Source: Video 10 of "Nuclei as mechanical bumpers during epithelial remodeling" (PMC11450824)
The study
The authors film the epithelium of living early Drosophila embryos during germband extension, when cells exchange neighbours and the tissue elongates, and ask how the shape and position of nuclei relate to cell remodeling. They perturb kugelkern (kuk), which encodes a lamin-like nuclear protein, by shRNA, and microtubules by injecting colchicine.

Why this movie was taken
It is a zoomed view of a few germband cells in an embryo with both perturbations (kuk shRNA plus colchicine, "kuk MT-"). Green (false colour) is RFP:NLS, marking nuclei; magenta is Spider:GFP, marking cell outlines. Single panel, spinning disk confocal. The view appears to be one optical plane parallel to the surface, so a nucleus can change in apparent size or brightness by moving along the apical-basal axis; the depth is not stated. One frame every 15 s; the printed clock runs from 00:00:00 to 00:28:15 (read as h:min:s). Scale bar 5 µm.

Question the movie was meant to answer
How do neighbouring nuclei behave over time, in position and shape, when both perturbations are combined?

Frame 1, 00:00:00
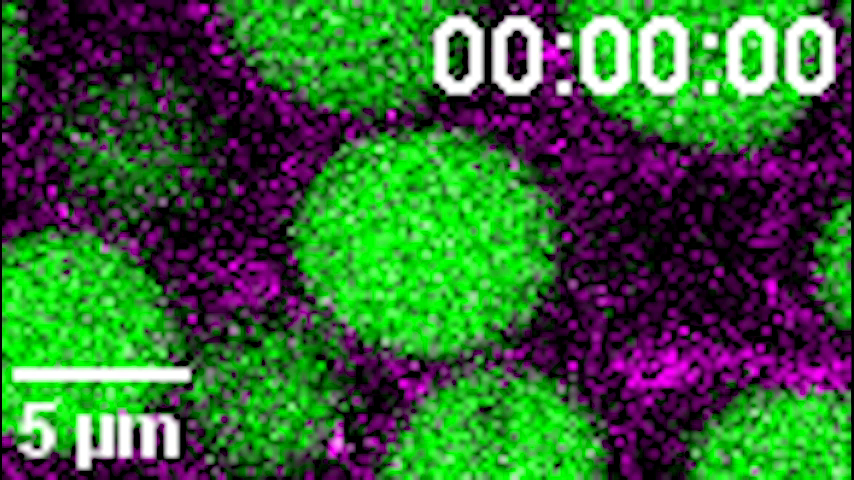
The germband is a single-layered epithelium whose tall, tightly packed cells swap neighbours during extension, so each cell must remodel its lateral membranes around a nucleus nearly as wide as itself. Other work shows that nuclei start in a common apical plane and uncrowd by deforming and by moving to deeper levels, and that microtubules both drive this dispersion and hold nuclei at the right distance from the apical surface [PMC12697561]. Kugelkern is a farnesylated inner nuclear membrane protein whose excess lobulates nuclei [PMC10660854]; in this study's other movies its loss leaves nuclei round and scattered in depth, while microtubule loss alone leaves them lobed and level. Removing both should leave round nuclei that resist deformation and cannot be moved apart properly. The experiment asks how such nuclei share the space.

At the start, the nuclei look like interphase nuclei with intact envelopes, since RFP:NLS is sharply confined within them. The central nucleus is smooth and slightly oval, about 7.4 by 6.5 µm, without the lobes and grooves of the study's control nuclei, as reduced Kuk predicts. The nuclei are not level: several fill the plane brightly, two toward the left are faint and probably lie mostly above or below it, and the region just right of the central nucleus contains none. Stiff, round nuclei failing to fit side by side would give this staggering, though poor anchoring could too. Spider:GFP outlines are weak and diffuse, so cell contacts cannot yet be traced confidently.

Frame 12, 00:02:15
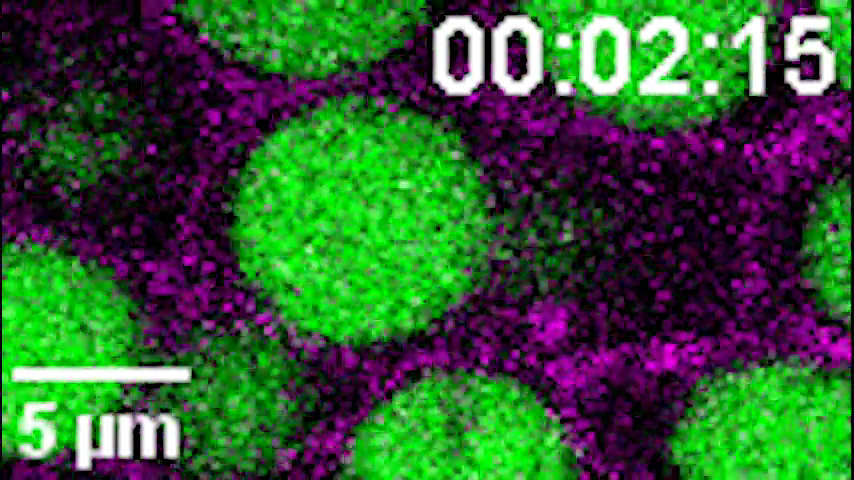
The epithelium is flowing as a sheet, carrying its nuclei with it: most bright nuclei move the same way, toward the left, by about 1–2 µm in just over two minutes. Shared displacement points to tissue flow or whole-embryo drift rather than nuclei migrating inside their cells. The motion is not perfectly uniform, however. The central nucleus travels nearly 2 µm while its lower neighbour moves about 1 µm, so a wider gap opens between them; local cell rearrangement or nuclear slippage could explain this, and the weak Spider:GFP outlines cannot separate the two.

The central nucleus also becomes rounder, about 7 µm in both directions, with no fold or bleb. It may have relaxed after losing lateral pressure, or the plane may now cut it at another level. Beside it, in the previously empty region, faint RFP:NLS signal builds up, probably the tip of a nucleus entering the plane, while the upper-left faint nucleus dims and shrinks. These opposite changes suggest that neighbouring nuclei are shifting apical-basally relative to one another, although tissue tilt could contribute.

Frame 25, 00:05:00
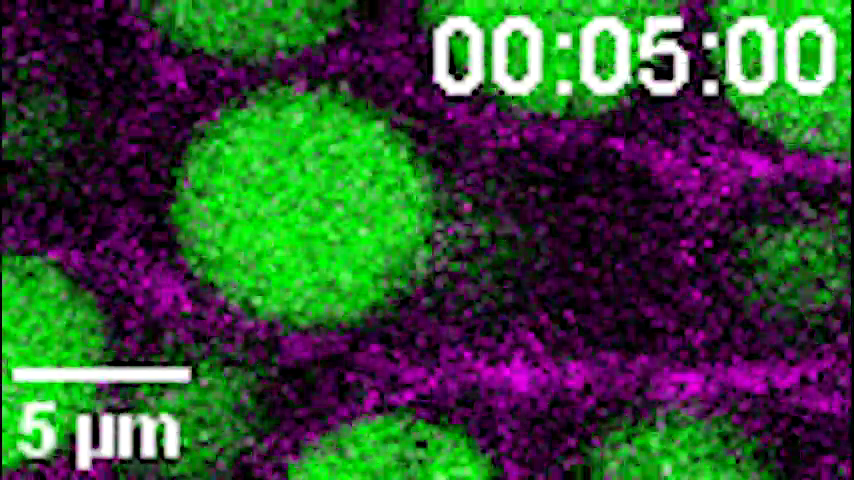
The neighbouring nuclei keep shifting in depth relative to one another, and the clearest excursion reverses. The faint nucleus beside the central one expands to roughly 4–4.5 µm across by about 00:03:00–00:04:00, then shrinks to a trace by 00:05:00. The earlier-noted entry was therefore temporary, as if only its tip crossed the plane. The right-hand nucleus and the lower-right one also dim or narrow, while the central nucleus stays bright and about 7 µm wide. Uniform bleaching or a simple whole-field focus shift fits poorly, but local tissue tilt or undulation remains possible. Round nuclei competing for the same level could push one another up and down in this way; poor anchoring could also allow it, and this movie alone cannot tell them apart.

The central nucleus shows no fold or indentation, even with its neighbour's signal pressed against it. The sheet keeps flowing left, about 1.5–2.5 µm in this interval. Spider:GFP now outlines the region right of the central nucleus: a continuous band runs below it and a fainter contact separates it from the central nucleus. That region is therefore probably a separate cell whose own nucleus lies mostly at another level, with only a tip showing.

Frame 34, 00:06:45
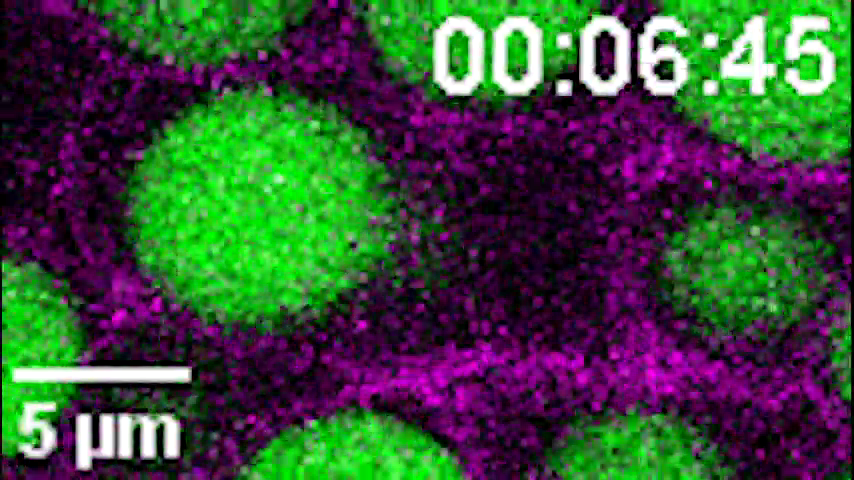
The right-hand nucleus reverses its earlier withdrawal from the plane. It stays faint until about 00:06:15, then brightens within 30 s to a profile about 4.5 by 3.5 µm. Meanwhile the faint nucleus at lower left fades almost completely, and the central one stays bright and about 7 µm wide, still without a lobe or fold. Opposite changes in close neighbours again suggest that nuclei move along the apical-basal axis individually, although a tilting or undulating sheet could contribute. Either mutual displacement of crowded round nuclei or poor anchoring could produce this; the movie reports no force.

Lateral movement remains mostly shared: the central and right-hand nuclei both travel about 1.3–1.5 µm left, keeping nearly the same spacing, so tissue flow or drift still explains it best. Spider:GFP shows a contact between the right-hand nucleus and the nucleus-poor region, joining the lower band, and a fainter one against the central nucleus. The nucleus-poor region is thus a cell about 7 µm wide between two others. The faint RFP:NLS lies just inside its contact with the central cell, so it probably comes from that cell's own nucleus, sitting off the plane.

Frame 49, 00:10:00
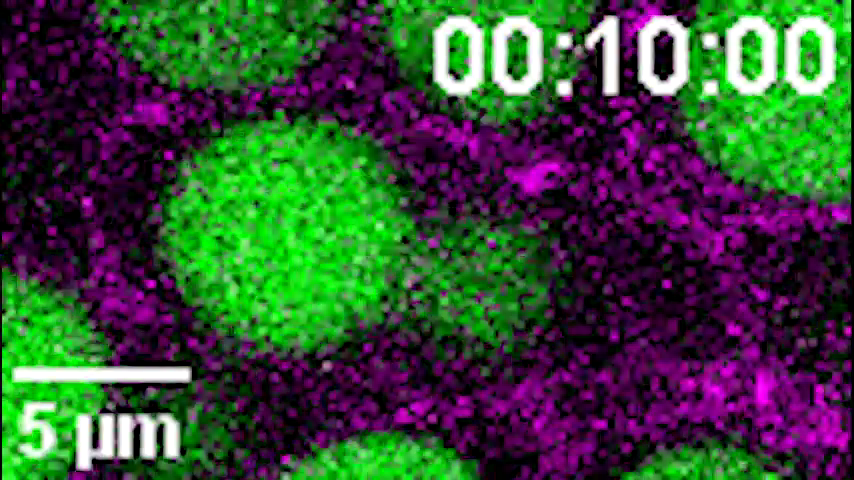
Neighbouring nuclei keep trading places in the plane. The faint nucleus beside the central one re-enters by 00:07:30, dims near 00:09:30, then recovers to about 4 µm across. Its earlier visit was therefore not isolated. The right-hand nucleus enlarges while moving right, then fades abruptly between 00:08:15 and 00:08:45. Its cell does not leave with it: the Spider:GFP contact on its near side stays in view, with a dark, nucleus-free space behind it at 00:09:30–00:10:00. The nucleus has therefore mainly moved to another depth inside its cell, with some sideways shift. Mutual displacement of crowded nuclei or poor anchoring could drive these excursions, with tissue undulation still possible.

The sheet's leftward motion reverses: the central nucleus ends about 0.8 µm rightward, but the lower-right one travels nearly 2 µm. Reversal makes steady extension flow a weaker explanation for the earlier drift, while unequal displacement suggests local stretching or nuclear slippage. The central nucleus stays smooth and round, with no visible indentation beside its neighbour. The neighbour's cell is now about 9 µm wide along the line between the two flanking cells, although only the tip of its nucleus is in the plane. That tip lies against the contact with the central cell rather than in the middle of its own.

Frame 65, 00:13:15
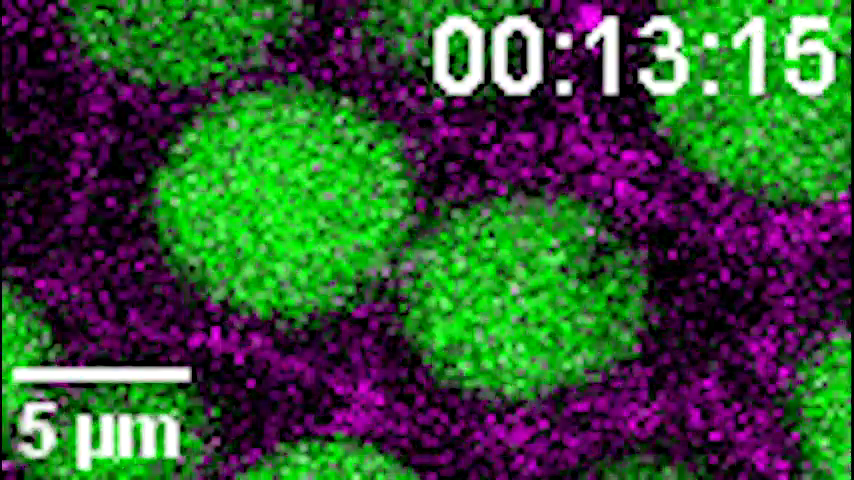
The nucleus beside the central one makes its largest excursion so far, bringing its wide middle toward the plane. It first withdraws, fading to a trace by 00:11:00, then expands from about 4 µm across near 00:12:15 to a bright profile of about 7 by 5.5 µm by 00:13:15. The faint signal was therefore the tip of a full-sized nucleus, not a fragment or bleb. If it is a sphere of about 7 µm, it shifted some 1.5–2 µm in depth in about two minutes relative to the plane. That is not unusually fast: dispersing control nuclei reach peak speeds near 1.3 µm/min in other work [PMC12697561].

As the neighbour fills out, the two nuclear centres move from about 6 to 7 µm apart and the nuclei end nearly touching, without a deep dent in either. They had probably been staggered in depth and now pack side by side across the thin Spider:GFP contact between their cells. The central nucleus shifts nearly 1 µm upward, away from the arrival, as if making room. The lower-left nucleus also brightens while the upper-middle one recedes after 00:11:30, so the movements remain uncoordinated. Round nuclei displacing one another from a shared level would look like this; local tissue undulation could still contribute.

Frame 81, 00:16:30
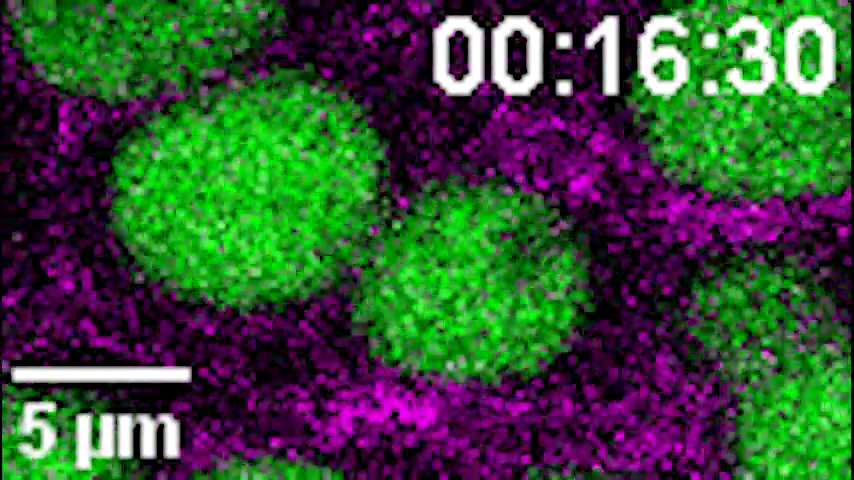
The nucleus that surfaced beside the central one now holds its depth instead of bobbing straight back. It widens to about 7 by 6.5 µm by 00:14:15, stays near that size until about 00:15:30, and eases to 6.6 by 5.6 µm at 00:16:30. Side-by-side packing can therefore persist for minutes, so depth excursions are episodic. The centres sit about 7.6 µm apart when both nuclei are widest and about 6.9 µm apart as the neighbour narrows, supporting the view that depth staggering lets them overlap. A darker patch recurs inside the neighbour, probably a nucleolus or dense chromatin excluding RFP:NLS, though a shallow dent is possible.

The central nucleus deforms a little in response to the crowding. Its length-to-width ratio rises from about 1.1 before the neighbour filled the plane to about 1.2, while its area stays near 37 µm², so it changes shape rather than level. It is flattened roughly between its neighbour and the approaching upper-left nucleus, as mild squeezing would produce. Farther right, another nucleus tip enters around 00:16:00–00:16:30, about where the right-hand cell was left empty near 00:08:45, so this is probably the same nucleus returning. The group drifts briefly right, then left after 00:14:15, again suggesting shared tissue motion. A thin Spider:GFP contact runs between the central pair.

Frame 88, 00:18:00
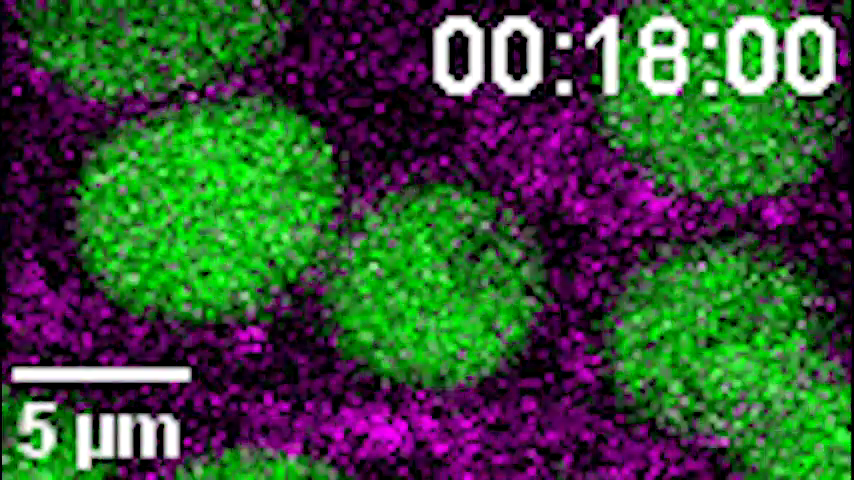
The nucleus farther right makes the same tip-to-middle excursion, so changing depth is not peculiar to the central nucleus's neighbour. Its tip widens from a faint patch about 4 by 3 µm to a bright profile about 6 by 5.5 µm, mostly between 00:16:45 and 00:17:30, then holds near that size. Its growing left edge outruns the roughly 1 µm leftward drift that the central pair share, so sideways flow alone cannot explain it. The upper-right nucleus dims only slightly, so a simple exchange of level between these two is weakly supported. The arrival's signal merges with the lower-right nucleus, probably because the two overlap in depth.

The neighbour narrows slightly around 00:17:00–00:17:30 and partly recovers, staying beside the central nucleus. That nucleus is now at its most oval, about 7.7 by 6.1 µm, with an unchanged area. It is smooth and unlobed, so these crowded, Kuk-depleted nuclei yield only modestly when packed. Spider:GFP separates the neighbour from the new arrival, as expected for a cell contact, and a second thin contact lies between the central pair. The neighbour's cell is thus about 7 µm wide, barely wider than its nucleus at this level.

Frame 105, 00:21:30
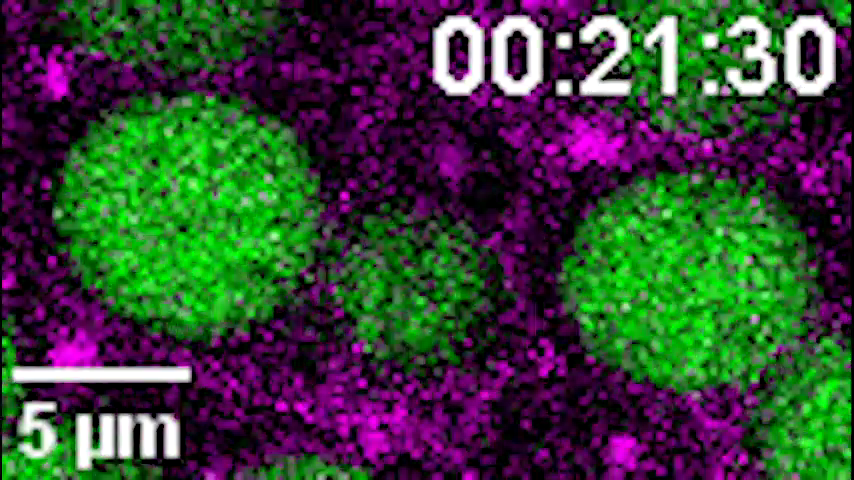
The neighbour that had packed beside the central nucleus is withdrawing from the plane, while the nucleus to its right completes its arrival. The neighbour first widens slightly, to about 6.2 µm across at 00:18:45, then fades and narrows steadily to about 4.5 µm. If it is still a sphere of about 7 µm, that means roughly 1 µm of movement in depth, slower than its entry. The right nucleus brightens to about 7 by 6 µm and moves up and left, resolving its overlap with the lower-right one. The upper-right nucleus retreats and dims, so adjacent nuclei again change oppositely. One round nucleus rising as another sinks is what competition for a shared level would look like, but tissue undulation is not excluded.

The central nucleus stays bright and smooth and relaxes as its neighbour leaves. Its length-to-width ratio falls from about 1.25 to 1.1, ending near 7.4 by 6.7 µm, which supports the idea that side-by-side packing had squeezed it. Its centre remains about 6.7 µm from the neighbour's throughout, so the pair does not always draw together when the neighbour leaves the plane. Spider:GFP sharpens into brighter spots between nuclei, possibly cell junctions, and the thin contact between the central pair persists as the neighbour recedes.

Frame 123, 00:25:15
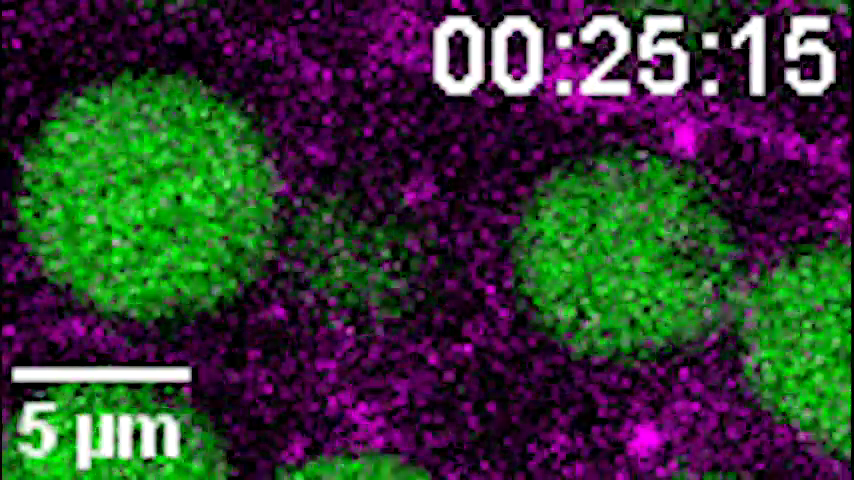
The neighbour continues its withdrawal, but in a jerk rather than steadily. Its profile stays near 4.5 µm until 00:22:15, almost vanishes by 00:22:45, then returns as a faint patch of about 4 µm by 00:24:45 and dims again. Near a nuclear tip small depth changes have large effects: for a 7 µm sphere, this dropout needs only about 1 µm. Bobbing has resumed after the longer side-by-side packing.

The right nucleus also dims and narrows, to about 5.4 µm at 00:24:00, before partly recovering to 6 µm. This time two adjacent nuclei retreat and recover at similar times, which makes local tissue undulation more credible. The central nucleus nevertheless stays smooth, round and about 7 µm wide, so a whole-field focus change is unlikely.

After 00:24:00 the group shifts left, but unequally: the central nucleus by about 1.2 µm and the right one by nearly 2 µm, so their centres begin to close, from about 14.7 to 13.8 µm. The lower-right nucleus comes against the right one, whose facing side looks dimmer, from overlap or a shallow dent. Spider:GFP now shows the neighbour's cell as a separate compartment, with one contact against the central nucleus and one against the right nucleus. It is about 6 µm wide, against roughly 7 µm while its nucleus filled the plane.

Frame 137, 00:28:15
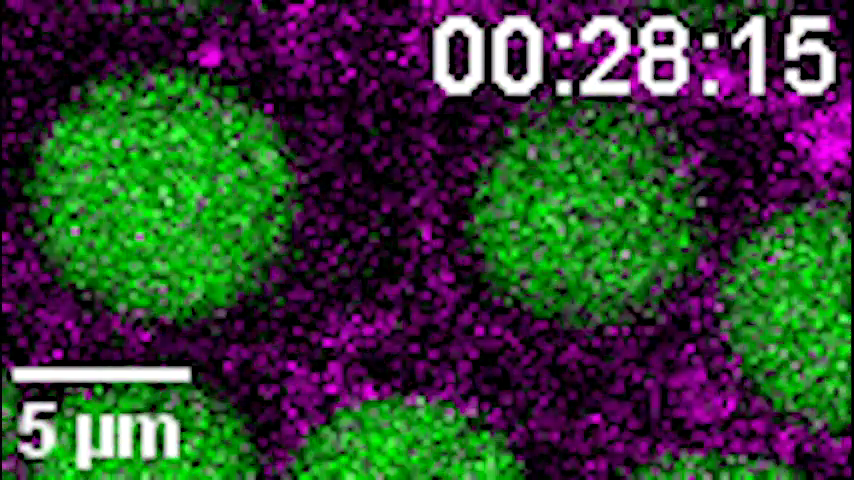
The neighbour's nucleus has now left the plane, and its cell narrows as nuclei on different sides close in around the space it vacated. Its faint tip is nearly gone by 00:25:45 and does not return by the end. Up to 00:26:45 the central nucleus moves about 0.8 µm right while the right nucleus moves almost 1 µm left. Opposite motion rules out shared drift for that step. The pair's centres close from about 13.8 µm to 12.2 µm by 00:26:45 and then hold, while the lower-middle nucleus advances about 1.5 µm toward the same region. The two Spider:GFP contacts that flank the neighbour's cell draw together, from about 6 µm apart to roughly 4–5 µm, so the cell itself narrows at this level. Loss of its nucleus cannot be the whole cause, because this cell was 7–9 µm wide earlier when only a nuclear tip was in the plane; cell rearrangement or contraction probably contributes.

The right nucleus becomes a round profile about 6 µm across and separates from its lower-right neighbour; its dim side disappears, so any dent was transient. The central nucleus remains smooth, about 7.3 by 6.8 µm. Across the movie, these doubly perturbed nuclei stay largely round while their depths vary repeatedly. In the study's movie of microtubule loss alone nuclei stay mostly level, whereas round nuclei after kuk loss alone also fade and return. The depth changes therefore go with nuclear roundness and crowding at least as well as with lost anchoring, though without depth sections tissue undulation cannot be excluded.

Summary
The germband epithelium packs tall cells whose nuclei are about as wide as the cells, so neighbouring nuclei must share limited lateral space. In this embryo, with Kugelkern reduced and microtubules disrupted, nuclei remain rounded and keep RFP:NLS inside, but repeatedly change level relative to the imaging plane. The central nucleus stays in the plane throughout, about 7 µm wide. Its neighbour shows only a tip, intermittently, until about 00:11:00, then expands to about 7 by 5.5 µm by 00:13:15. It sits beside the central nucleus for several minutes, withdraws after 00:18:45, and is gone soon after 00:25:45. While the two are packed side by side the central nucleus becomes mildly oval, then rounds up again. The nucleus to the right fades around 00:08:30, leaving its cell visibly empty; a nucleus, probably the same one, arrives there between 00:16:00 and 00:17:30 and stays, with partial dimming near 00:24:00. Shared drift, first leftward and later reversing, carries the group. Late on, the neighbour's cell narrows and the central and right nuclei approach each other across it.

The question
The movie answers partly. Neighbouring nuclei change depth repeatedly, often in opposite directions, within one to several minutes: the neighbour is nearly absent at 00:06:45, wide at 00:13:15, small at 00:21:30 and absent at 00:28:15, while the central nucleus persists. Shapes stay mostly round or mildly oval, with no lasting lobe or deep dent; large profile changes mainly reflect which level is cut. This fits stiff, round nuclei that cannot pack into one layer and displace one another. Other work shows that microtubules normally move nuclei out of the common apical plane and also keep them spaced from the apical surface [PMC12697561], so poor positioning may add to it. In the study's companion movies, nuclei stay mostly level and lobed after microtubule loss alone, while some of the round nuclei after kuk loss alone also fade and return. Depth shifts are thus not unique to the combined perturbation. Local tissue tilt or undulation could contribute, and one plane, one embryo and few nuclei cannot settle the cause.

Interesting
1. The central nucleus holds its level while its neighbour bobs. Which nucleus keeps the shared level may be decided by crowding, or anchoring may differ from cell to cell. The contrast is clear, the cause uncertain. Track nuclei in fast z-stacks against apical and basal membranes, which would also separate nuclear movement from tissue undulation, and compare with single perturbations and controls.

2. The neighbour's cell narrows after its nucleus leaves the plane: the contacts flanking it draw from about 6 to 4–5 µm apart, and the central and right centres close from about 14.7 to 12.2 µm between about 00:24:15 and 00:26:45. A nucleus might prop its cell open at its own level, but the same cell was 7–9 µm wide earlier with only a nuclear tip in the plane, so cell rearrangement or contraction may matter more. Confidence in the narrowing is moderate, in the cause low. Segment a brighter membrane marker in 3D and correlate nuclear depth with cell cross-section.

3. The central nucleus yields slightly when packed. Its length-to-width ratio rises from about 1.1 to 1.2–1.3 while the neighbour lies beside it and returns to about 1.1 afterwards, with its area staying at about 36–39 µm². This looks like reversible squeezing by contact, with little deformation. Confidence is moderate, from one event. Measure shape in 3D against contact with neighbouring nuclei, in kuk and control embryos.

